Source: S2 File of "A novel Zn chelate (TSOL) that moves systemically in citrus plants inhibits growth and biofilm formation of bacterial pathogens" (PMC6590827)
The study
The authors test TSOL, a zinc chelate made of zinc, salicylic acid and hydrogen peroxide, on citrus bacterial pathogens or their culturable relatives, in batch cultures and under flow in microfluidic chambers that mimic plant vessels, and follow zinc uptake in citrus seedlings.

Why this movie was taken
It looks at Xanthomonas citri subsp. citri (strain 306), the citrus canker bacterium, under constant flow (0.05 µL/min). Bacteria were introduced into two parallel channels and left to form biofilm in SB medium; then 60 ppm TSOL in SB medium was given to one channel only. In-frame labels mark the upper channel as "60ppm TSOL-SP in SB medium" and the lower as "SB medium" (untreated control); the written caption instead says the lower channel was treated, so the assignment is not fully certain. Transmitted-light microscopy (phase contrast or DIC), no fluorescent marker. The printed clock runs from 27:58:36 to 38:58:37 (read as h:min:s), about 20 min per frame over 34 frames. When TSOL was added on this clock is not stated. Scale bar 50 µm.

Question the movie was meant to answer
How does already formed biofilm in each channel behave over time, with and without TSOL in the flowing medium?

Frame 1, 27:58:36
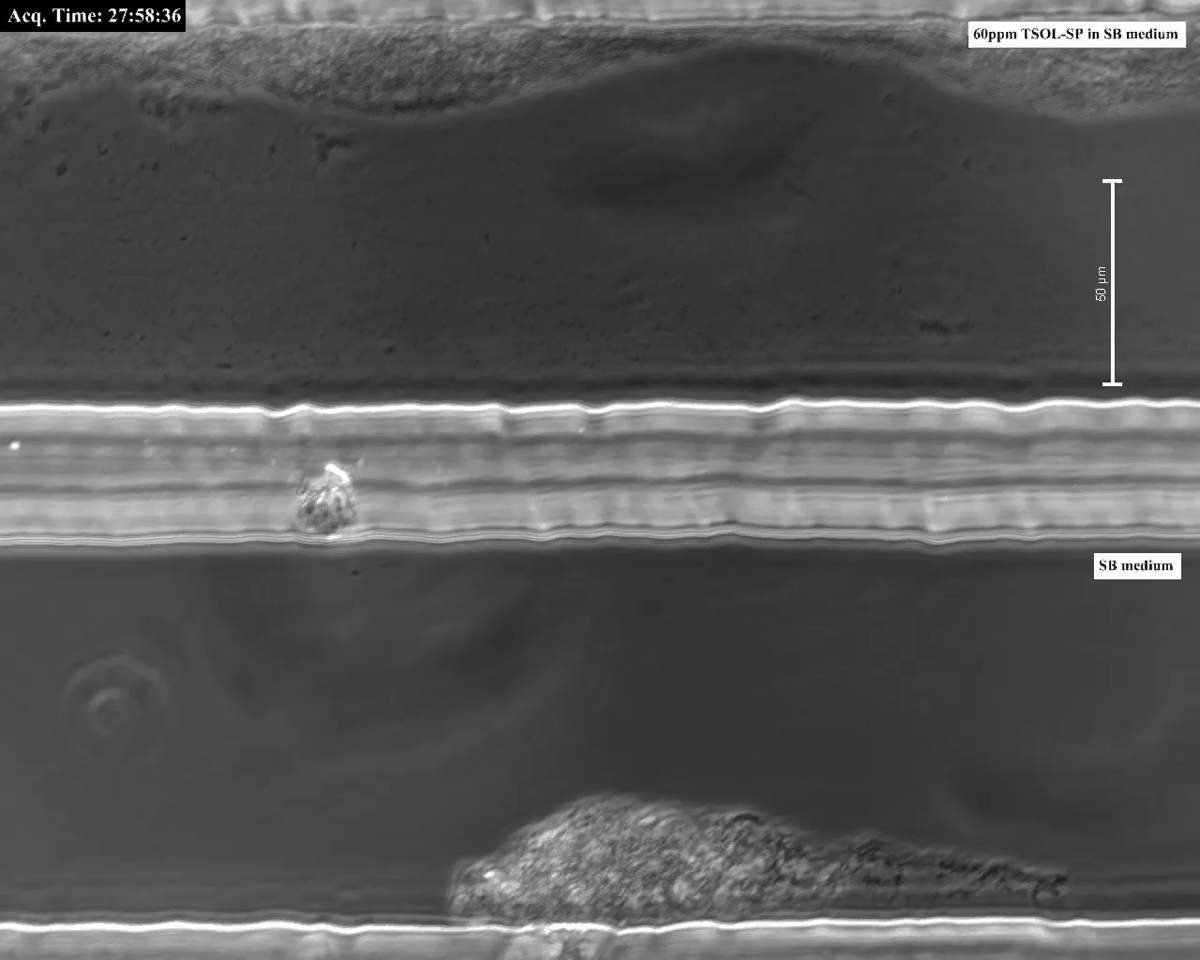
Xanthomonas citri, the citrus canker bacterium, is growing here as wall-attached biofilm in two flow channels that stand in for plant vessels. From other work, its rod-shaped cells hold to surfaces with adhesins and type IV pili and embed themselves in a xanthan-rich matrix. Flow feeds the colony and removes waste, but it also drags on the colony and carries off loose cells, so biofilm size reflects growth and attachment set against death and detachment. TSOL adds zinc, salicylic acid and peroxide. Excess zinc can disable proteins and peroxide oxidises cell components, and the test is whether this reaches cells already sheltered in matrix.

Both channels hold established biofilm, but in different forms. In the TSOL-labelled channel, cells line one side wall as a continuous, undulating layer up to about 20 µm thick, with a few small clumps and specks elsewhere on the surface. In the SB-labelled channel, they form one dense mound about 30 µm high and 150 µm long, drawn out into a thin tail that probably points downstream; the rest of that channel is nearly bare. Because the starting biofilms differ, each channel is best compared with its own beginning. This frame cannot show whether TSOL has arrived, and the caption disputes which channel receives it.

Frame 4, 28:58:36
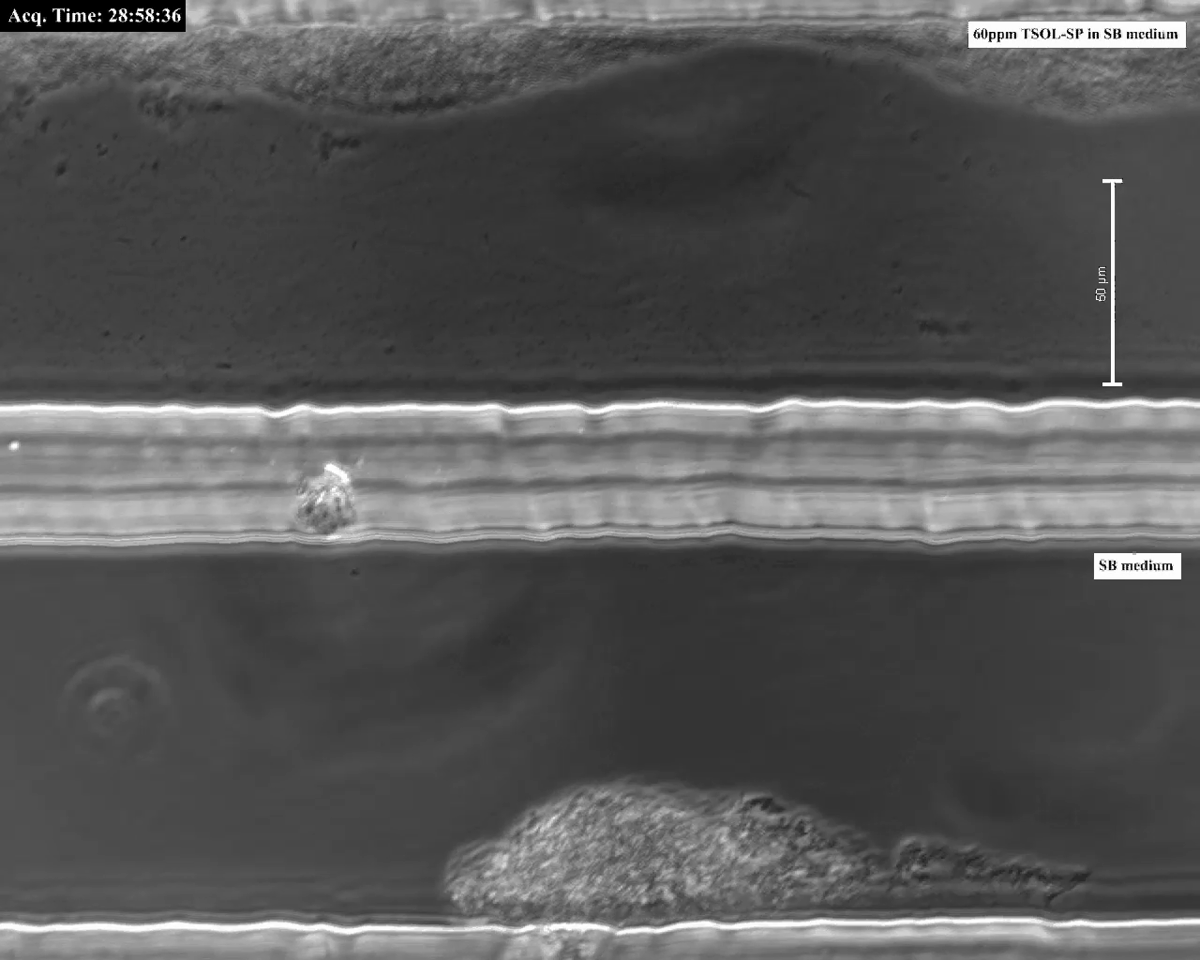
The SB-labelled colony is still growing, while the wall layer in the TSOL-labelled channel neither grows nor sheds. Over the hour, the mound rises gradually by about 4 µm and bulges downstream, while its upstream edge barely advances. A dark patch near the crest rides outward with the surface, so division and matrix production inside are probably pushing older material ahead of them. Cells settling from the flow would more likely have buried it, although matrix swelling could add to the expansion. The tail lengthens by about 6 µm and a notch deepens where it joins the mound, which suggests that drag is stretching or weakening this junction, but the tail stays attached.

In the other channel, the wall layer keeps its outline and the isolated specks neither multiply nor wash away. One small clump lengthens by roughly one or two cell lengths, mostly in the first 20 minutes, then holds its size; residual growth, a captured cell or rearrangement could each do this. The layer's stillness fits arrested growth with adhesion and matrix intact, as TSOL might cause, but without a pre-treatment record, an already inactive biofilm would look the same. Stillness does not show that the cells are dead.

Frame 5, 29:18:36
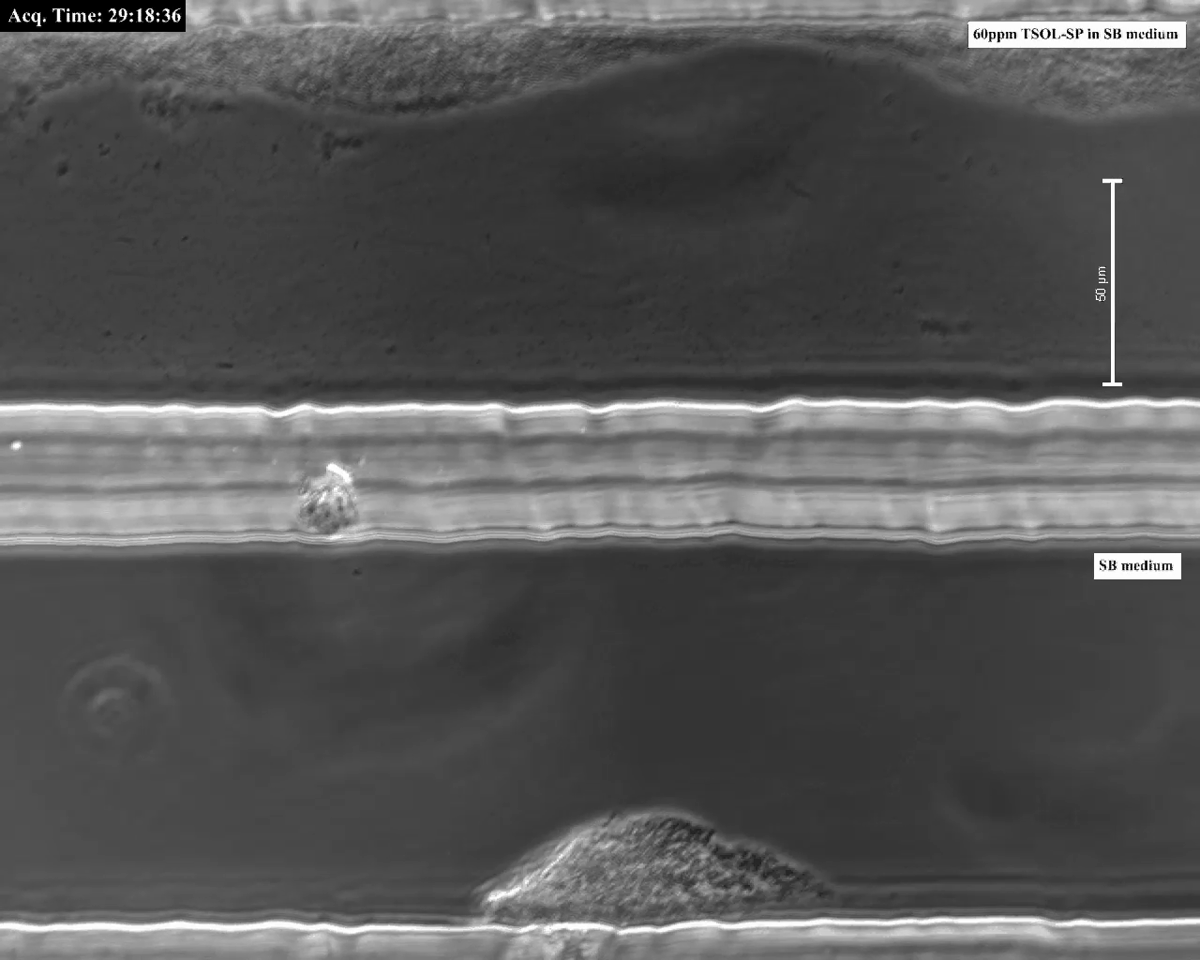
The SB-labelled colony sheds a large part of itself within one 20-minute interval, so detachment now outweighs the growth of the previous hour. It loses its whole tail, its outer crest and its upstream margin: height falls from about 35 to 27 µm, length from about 160 to 85 µm, and roughly half its visible area is gone. Such a large, abrupt loss fits sloughing, in which drag tears away cohesive matrix with its cells, better than gradual erosion. The break extends well beyond the notch, so the weak zone was not only the tail junction. The remaining core stays on the wall with a smooth, sloping upstream face, so adhesion at the base held where the outer matrix failed.

Growth into faster flow probably raised the drag, though enzymatic dispersal or a brief flow disturbance is possible, as is TSOL if the caption's assignment is correct. The TSOL-labelled layer and its clumps remain essentially unchanged.

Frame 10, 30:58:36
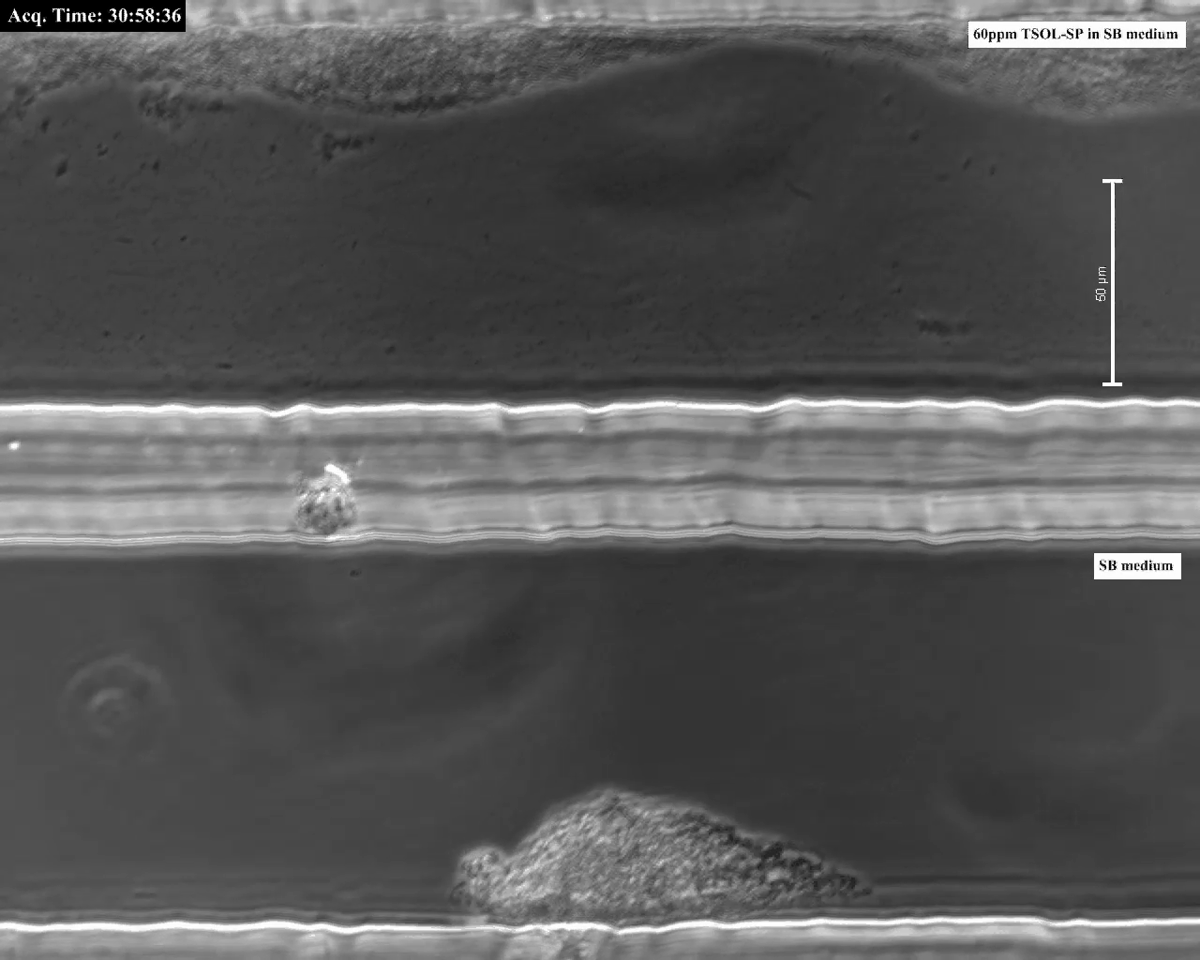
The remaining SB-labelled core is rebuilding, so sloughing left behind cells that can still grow. Over 100 minutes the colony rises from about 27 to 33 µm and lengthens from about 85 to 102 µm, enlarging its visible profile by nearly half. Such steady, broad expansion fits division plus new matrix, though swelling may contribute. This makes lethal TSOL exposure in this channel unlikely, whatever the caption says.

The regrowth is uneven. A rounded lobe forms at the presumed upstream foot, mostly within the first hour, and the crest shifts upstream. Cells freshly exposed by sloughing probably meet richer medium there, but a clump caught from the flow could also have seeded the lobe. The downstream end extends about 10 µm, through growth, drag or both.

The TSOL-labelled layer and its clumps still do not change. After three hours beside a regrowing colony, slow growth alone is a weaker explanation, but arrest by TSOL still cannot be separated from earlier inactivity.

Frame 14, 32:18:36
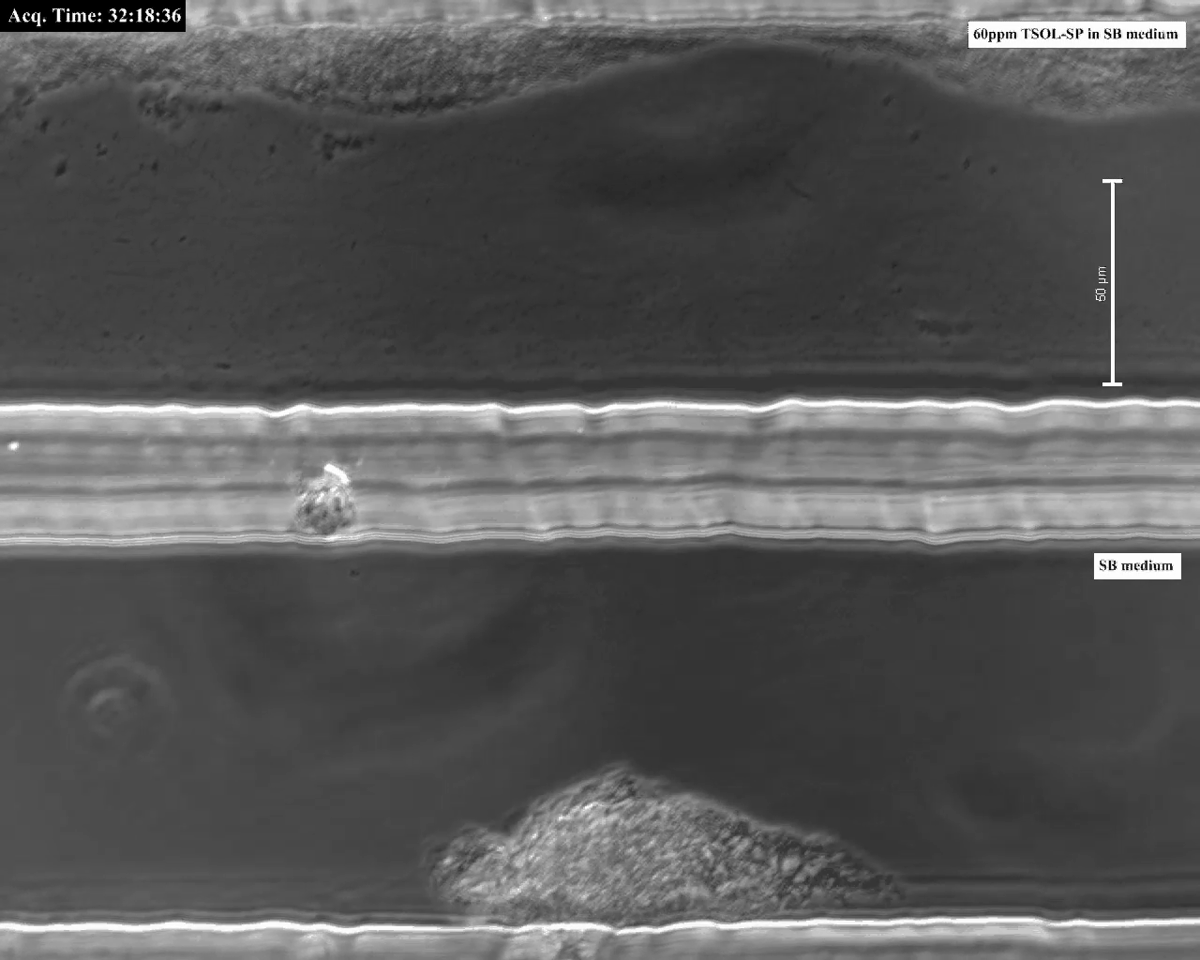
The SB-labelled colony keeps rebuilding and now stands taller than it did before sloughing. Over 80 minutes it rises steadily from about 33 to 39 µm and lengthens from about 102 to 116 µm, enlarging its profile by roughly a third. That is close to the earlier regrowth rate, as expected if dividing cells keep adding biomass and matrix, and no large piece is lost.

The colony extends about 6 µm upstream as well as downstream. Drag cannot pull biofilm against the flow, so growth probably drives the upstream advance. The rounded lobe there broadens into a looser, irregular front and begins merging with the mound. The crest sharpens, with faint wisps briefly trailing downstream of it, probably soft matrix and cells bent by flow. Exceeding the old height without sloughing suggests that height alone does not set the failure point; the long tail may also have mattered.

The TSOL-labelled layer still neither grows nor sheds, which keeps arrest and retained adhesion the best description.

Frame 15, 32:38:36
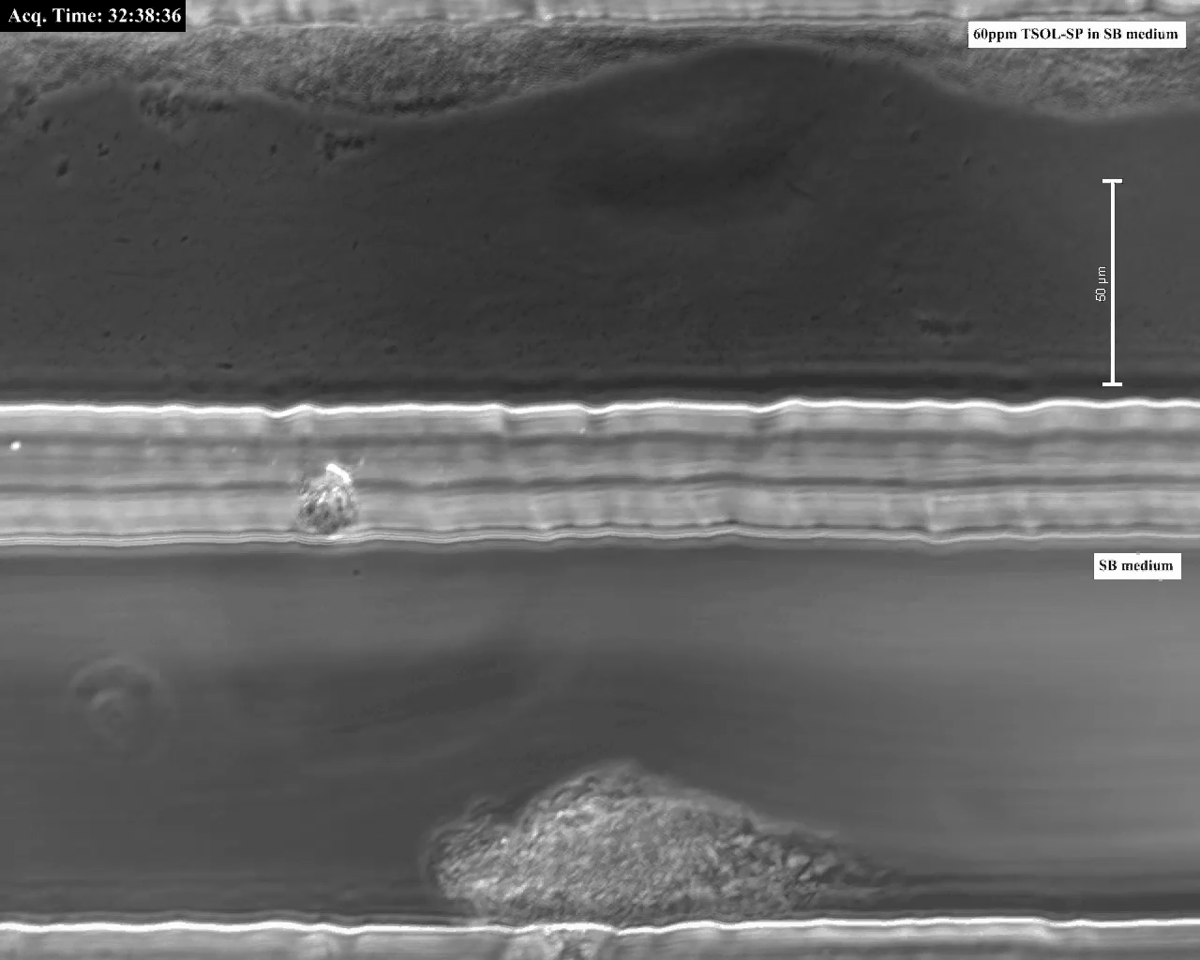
The SB-labelled colony keeps growing at its earlier pace, with the clearest gain now in its upstream shoulder. The summit rises only about 1 µm, as in previous 20-minute steps, and broadens, while the irregular lobe beside it rises by roughly 5 µm and both ends of the colony barely move. Division and matrix production probably continue in this upstream part, which meets fresh medium first, although captured cells could add to the lobe. Cell-rich texture in the downstream flank also keeps creeping outward, by about 1 µm, so that side has not stopped growing. The flank looks fainter at its tip, perhaps because soft matrix is being pulled by flow or because haze lowers its contrast, but no large piece is lost.

The medium becomes hazy, as a streaked band along the opposite wall that runs from the presumed upstream side and widens to fill the fluid downstream of the colony. Suspended cells or fragments passing during the exposure would do this, and because the band also lies upstream, this mound cannot be its only source. An optical disturbance could look similar, and one frame cannot decide.

The TSOL-labelled layer remains unchanged.

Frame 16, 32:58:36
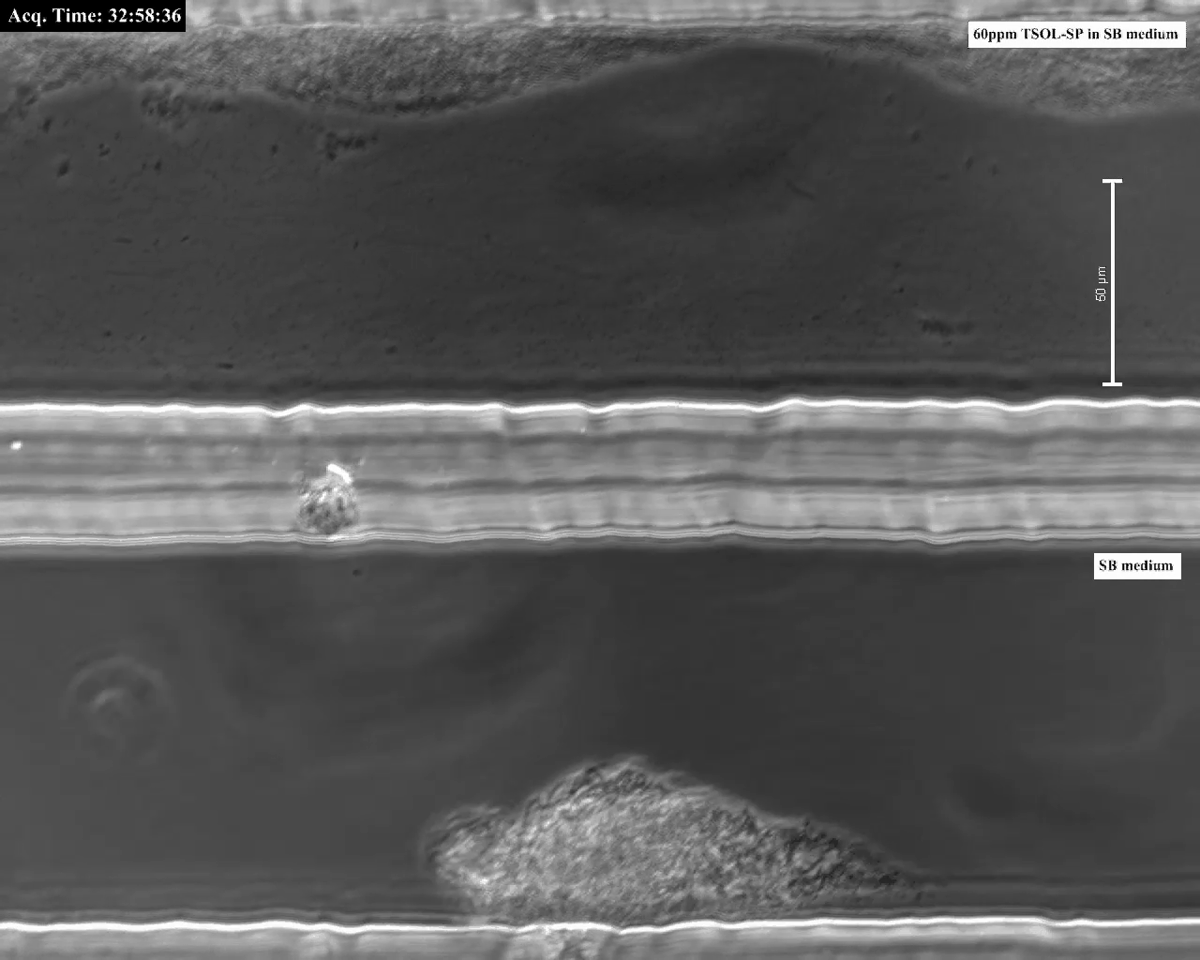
The SB-labelled colony continues its steady growth without a clear change in mode. The crest rises by about 1 µm to near 40 µm, the upstream lobe holds its position, and cell-rich texture in the downstream flank creeps another 1 µm or so along the wall. Compared with the last clear view, 40 minutes ago, this slope is about 2-3 µm thicker and its textured tip reaches a few micrometres further. Division and matrix production in the flank probably contribute, but drag may also be moving soft material into the lee of the mound, where slower flow would let it stay. The new tail is still short and broad-based, unlike the long one lost earlier.

The haze has cleared, so it was not biofilm settled in the channel, and the flank's faint look was at least partly haze. A brief passage of suspended cells or an optical disturbance remains possible, and the intact mound argues against it having shed much of that material.

The TSOL-labelled layer and its clumps still neither grow nor detach.

